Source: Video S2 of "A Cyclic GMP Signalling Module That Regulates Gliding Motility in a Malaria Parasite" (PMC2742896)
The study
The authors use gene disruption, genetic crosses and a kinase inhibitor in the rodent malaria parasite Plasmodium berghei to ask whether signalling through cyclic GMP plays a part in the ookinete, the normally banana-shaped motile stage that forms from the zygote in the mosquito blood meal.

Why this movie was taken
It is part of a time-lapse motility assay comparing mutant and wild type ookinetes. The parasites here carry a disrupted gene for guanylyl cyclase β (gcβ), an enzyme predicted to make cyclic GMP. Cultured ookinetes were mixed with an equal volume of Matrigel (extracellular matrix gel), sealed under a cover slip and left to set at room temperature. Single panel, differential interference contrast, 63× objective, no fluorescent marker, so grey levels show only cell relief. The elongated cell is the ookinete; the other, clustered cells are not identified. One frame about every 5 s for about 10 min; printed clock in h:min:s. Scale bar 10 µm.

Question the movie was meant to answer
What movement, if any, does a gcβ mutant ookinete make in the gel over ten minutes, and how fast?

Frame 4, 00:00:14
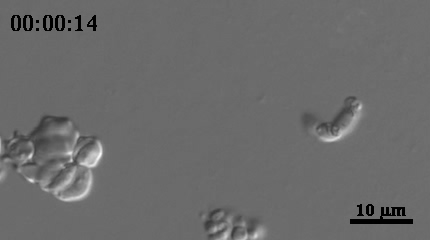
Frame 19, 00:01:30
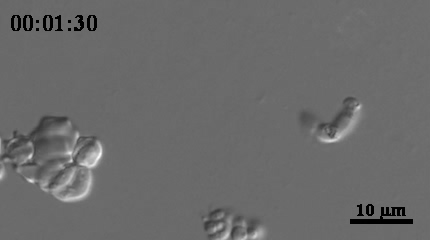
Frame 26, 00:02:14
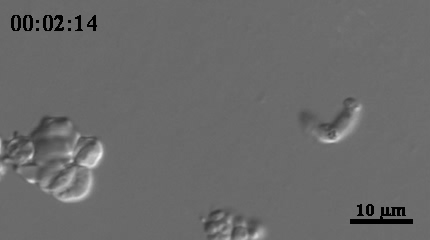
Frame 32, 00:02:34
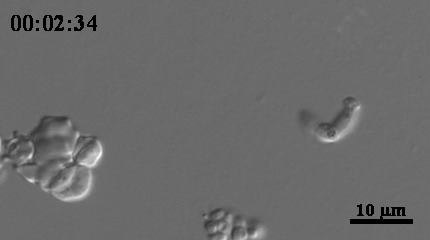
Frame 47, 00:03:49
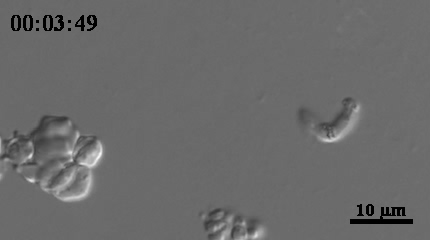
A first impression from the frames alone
The bend stays in the gel while it travels backward along the cell body, so the parasite deforms as it slides. Seen: the outer edge of the bend stays within about 0.3 µm, while the far tip advances about 3 µm and the opposite end draws in by 2 to 3 µm. Early on, the long straight part is the opposite arm. By the end it is the far arm, and the bend lies much closer to the trailing end. Body that was straight has therefore entered the curve, and body that was curved has probably straightened. A rigid banana-shaped cell would swing its arms or keep its bend at one place on the body. Established: microtubules and the inner membrane complex give the ookinete its shape, and wild type cells usually keep their curve while corkscrewing. Inference: the gel or a local adhesion imposes the curve and the body threads through it. This revises the notes' view that the curve is simply a fixed shape of the cell. It raises the possibility that low force without GCβ lets the matrix dictate the path.

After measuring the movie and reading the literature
A still bend fits ordinary slow corkscrew gliding
One slow mutant malaria parasite seems to pour its body through a bend that stays still in the gel, but a stiff corkscrew-shaped cell turning along its own track would look the same from above, and one normal parasite shows a similar passage.

The main limit first: this movie cannot say whether the parasite is stiff or flexible. A made-up flexible body sliding along a fixed path was fitted almost perfectly by a stiff helix, and both ideas predict the same depth at each place in the gel. The first reader's conclusion that the cell deforms is therefore not supported, though not disproved.

What was seen is sound, in the one gcβ cell filmed. The curve of the ookinete stays put in the gel, varying by about 0.1 µm, while the front tip advances 2.9 µm and the rear moves in 2.5 µm. The bend passes from 5.7 to 8.4 µm behind the tip. Neighbouring cells barely drift. The paper's own arrow marks the left end as apical, so the cell is gliding forward.

The reader argued that a rigid banana could not do this. Lying flat it could not: first and last outlines overlap by only 0.74. But a rigid corkscrew turning along its own track always fills that track, so its projected bend stands still. One helix fits all 16 sampled midlines to 0.10 µm, turns about its own axis without being told to, and has a radius of 1.9-2.0 µm and pitch of 12.6-14.1 µm, near published wild type tracks of 2.2 and 12.6 µm. Against this, the best helix places the rear arm about 1.6 µm or more out of plane early, where it looks fairly sharp, and a tilted planar curve of varying curvature fits nearly as well, 0.11 µm. I had read the blurring of the rear arm as evidence against threading; measured at fixed gel angles, edge slope changes little, so I withdraw it.

Elsewhere the count is small. One passage in one wild type cell shows the bend moving from 1.7 to 9.6 µm behind the tip, with 1.4-1.7 µm of wander in the gel. The pdeδ movie looked similar by eye but its measurement was inconclusive; two others had no usable bend. The wild type case makes low force from loss of GCβ an unnecessary cause.

The paper describes helical gliding of wild type and rare slow gliding of gcβ; its rotation plot covers wild type and pdeδ only, and its summary calls gcβ blocked. The nearest work ascribes helical motion to a fixed chiral shape. True shape change is known when IMC1h is lost.

What is left is modest: one gcβ cell whose slow movement is compatible with the ordinary screw. Depth series of several cells would test it.

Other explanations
(1) Flexible body threading a gel channel or adhesion (the reader's view), about 18%. For: midlines lie within 0.10-0.18 µm of one common path; edge slope is nearly constant at fixed gel angles. Neither separates it from a screw. Against: no feature requires bending; the literature ascribes ookinete helical motion to an approximately fixed chiral shape. The 'low force lets the matrix dictate' part is weakened by a similar passage in 1 wild type cell. (2) Planar rigid banana, about 6%. In-plane only: rejected, 0.74 overlap. Constant arc with tilt: 0.24 µm in a degenerate fit, 0.35 µm with focus. Variable-curvature planar shape with tilt: 0.11 µm free, almost as good as the helix, 0.15 with focus, so not firmly excluded. (3) Stationary constriction ring, about 1% as cause: no moving waist seen. (4) Drift, focus drift or splicing: rejected.

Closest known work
PMC4286792 (opened by keyword) is nearest: wild type ookinetes follow left-handed helical tracks and have an approximately fixed corkscrew shape. Same: geometry and dimensions. Different: no gcβ; no gel-fixed bend in passages read. PMC3402405 (opened by keyword): 84% of motile wild type ookinetes glide helically in Matrigel; IMC1h knockouts change shape drastically and lose rigidity. PMC9839348 (opened by keyword): Toxoplasma passes through a constriction fixed in the matrix, and it cites similar constrictions in ookinetes; a waist, not a bend. PMC8033522 (opened by keyword): path changes with substrate stiffness; no bend analysis seen. PMC2742896: source. Left as new: only that one gcβ cell's slow movement has a projection compatible with wild type helix geometry.

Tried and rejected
My earlier argument that focus exchange between the arms speaks against threading: withdrawn, since the fall came mostly from the tail leaving the box and a screw on its own track also predicts fixed depth at each gel position. Rigid-helix fit as a test of rigidity: fails its control. In-plane registration; constant arc. First skeleton ends unreliable. Wild type frame 20 invalid, and wild type outlines at frames 13-16 loose. S3 measurement inconclusive. Rigid-helix fit to wild type not run: outlines too loose and the fit does not discriminate.

